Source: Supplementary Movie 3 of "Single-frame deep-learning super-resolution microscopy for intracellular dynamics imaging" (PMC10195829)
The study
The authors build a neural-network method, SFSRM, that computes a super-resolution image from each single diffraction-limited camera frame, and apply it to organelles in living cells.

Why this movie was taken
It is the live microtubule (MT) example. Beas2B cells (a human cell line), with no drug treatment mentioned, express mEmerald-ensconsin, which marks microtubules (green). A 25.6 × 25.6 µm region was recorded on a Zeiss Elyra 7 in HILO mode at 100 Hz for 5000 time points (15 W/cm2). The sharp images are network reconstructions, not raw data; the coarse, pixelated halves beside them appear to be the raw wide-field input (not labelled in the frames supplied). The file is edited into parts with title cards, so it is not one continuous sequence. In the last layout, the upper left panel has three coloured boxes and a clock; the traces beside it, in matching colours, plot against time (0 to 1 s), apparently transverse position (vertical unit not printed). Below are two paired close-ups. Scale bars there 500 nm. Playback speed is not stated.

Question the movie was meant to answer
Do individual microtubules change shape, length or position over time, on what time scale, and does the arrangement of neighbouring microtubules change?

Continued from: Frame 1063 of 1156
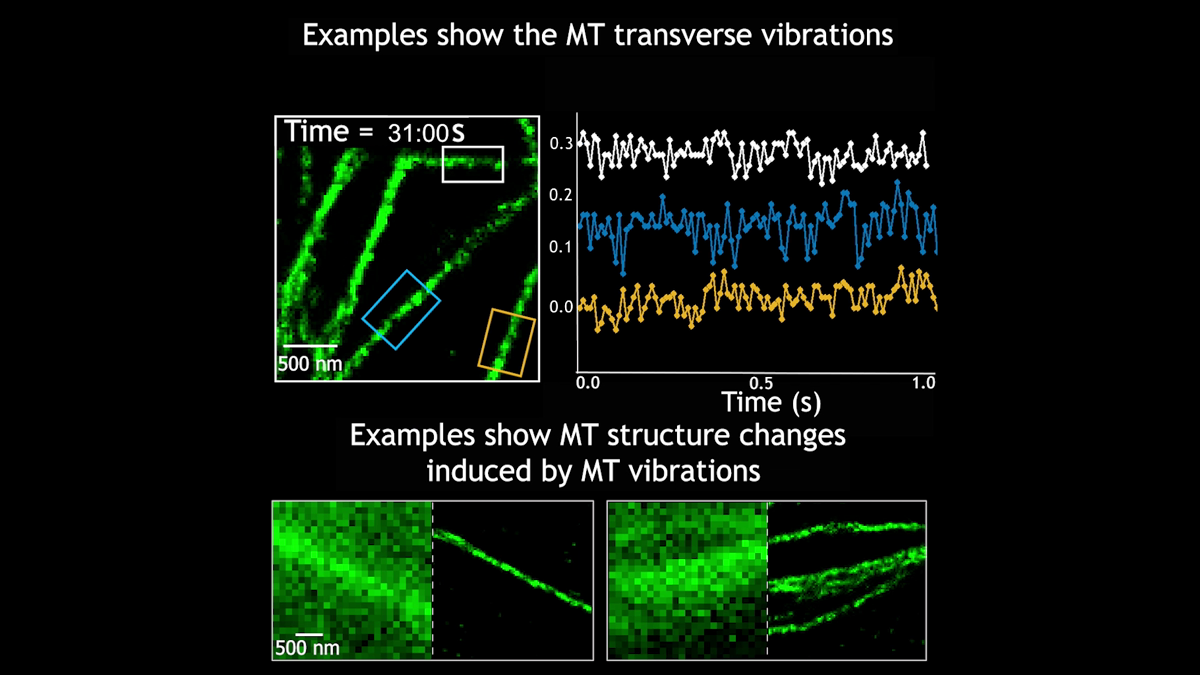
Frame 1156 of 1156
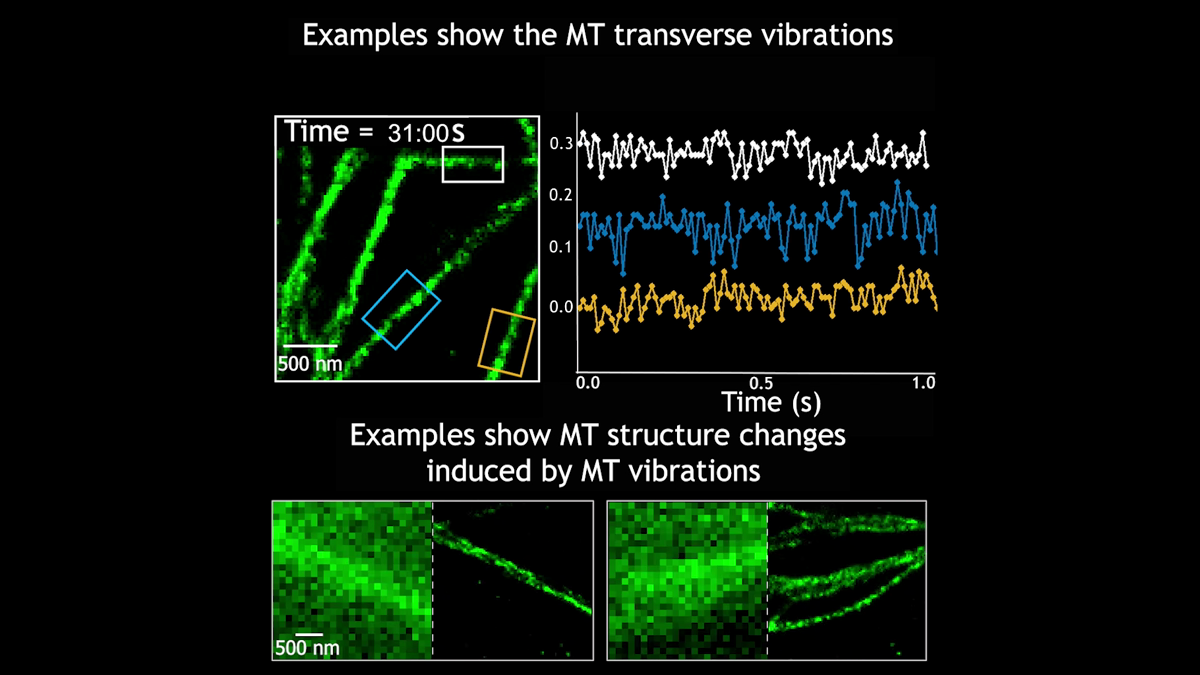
The paired microtubules in the first example switch between one line and two from nearly every view to the next, rather than parting once. The share of the strand that looks double swings between almost none and nearly all of its length about a dozen times, in changing places, with no memory from one view to the next and no matching change in the width of the raw ridge. Recurring parallel paths 0.1 to 0.2 µm apart still suit two microtubules lying side by side, but that gap is near or below the raw input's resolution, so much of the opening and closing is probably the reconstruction deciding differently from noisy frames. If some is real, any crosslinks between them are sparse or transient.

In the second example, the middle strand also alternates between one and two lines. The lower filament bows slightly outward but still meets it at the far junction, so that contact persists. The upper filament looks forked in several separate views, including the last, and side branches between strands appear for a single view and vanish; a poorly detected neighbour crossing there may explain them.

Neither example shows a lasting contact change or carries a clock, so vibration as the cause is untested. Overall, microtubules bend, shift and exchange neighbours within seconds while the broader network persists.

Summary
Microtubules in these Beas2B cells form a network whose broad layout persists while individual filaments bend, shift and trade neighbours. Over about 14.5 s in Part I (clock 04:48 to 28:56), the bundles and main crossings held their places, while one isolated end advanced by a little under 1 µm. In the bending example, a thick strand opened within about 2 s (00:00 to 03:20), and filaments later gathered by about 20 s and fanned apart by about 33 s. One arched microtubule unbent over some 25 s, its radius rising from about 3.2 to 5.3 µm, then plateauing. The isolated end kept growing at about 0.05 to 0.06 µm/s, with a slower stretch, until it neared the edge of the view at about 38 s; catastrophe was not established. At 100 Hz, filaments jittered by roughly 15 to 25 nm without clear rhythm, much of it probably localisation noise. Drag, the surrounding network and local contacts probably confine microtubules, while thermal forces, motors or actomyosin move them. None of these forces was measured. Part I and the first bending clip count 10 ms frames in sixties; the slow bending view runs in seconds.

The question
Partly answered. Position and neighbour arrangement change within seconds: filaments converge, separate and re-form contacts (frames 346 to 397). Shape changes over tens of seconds in the unbending arch (397 to 514), whereas its 100 Hz radius changes may include fitting noise. Length increases over tens of seconds at one end, seen in Part I and again in the raw view of Part III (34 to 172, 577 to 766), but shrinkage cannot be told from fading signal. Sideways shifts over seconds move a whole 2 µm span together, so they are real; the 10 ms jitter is not shared beyond about a micrometre and has no frame-to-frame memory, so it is only an upper limit on real vibration (847 to 1057). Close pairs flicker between one line and two (1063 to 1156) without memory or a matching change in the raw ridge, so structural change caused by vibration is untested.

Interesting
The arched microtubule leaves a neighbour, unbends gradually, then stops short of straight. Links or viscoelastic cytoplasm may yield and then hold the remaining curve; in a kidney epithelial line, dynein-made bends relax when transient pinning points release (PMC4790857). Confidence is moderate, because the late outline is faint. Test by tracking many arches after inhibiting dynein, kinesin-1 or myosin II, and by cutting filaments with a laser.

The growing end gains only about 0.05 to 0.06 µm/s, below typical rates, and the reconstruction lags the raw filament by dropping its dim end. Frequent brief pauses or ensconsin expression could slow it, or the label could trail the tip, since MAP7 loads late on new ends (PMC7710357). Confidence in slow advance is moderate, from one end; its cause is open. Test with an EB3 tip marker and dim tubulin label across ensconsin levels.

Fast jitter loses its coherence along the oblique filament within about a micrometre, although a stiff span held at its crossings should bow as a whole, as it does in the slow shift. Localisation noise is the simplest explanation; very short-wavelength bending is less likely. Confidence is moderate. Test by imaging fixed cells the same way, and by comparing brighter and dimmer labels on the same filament.

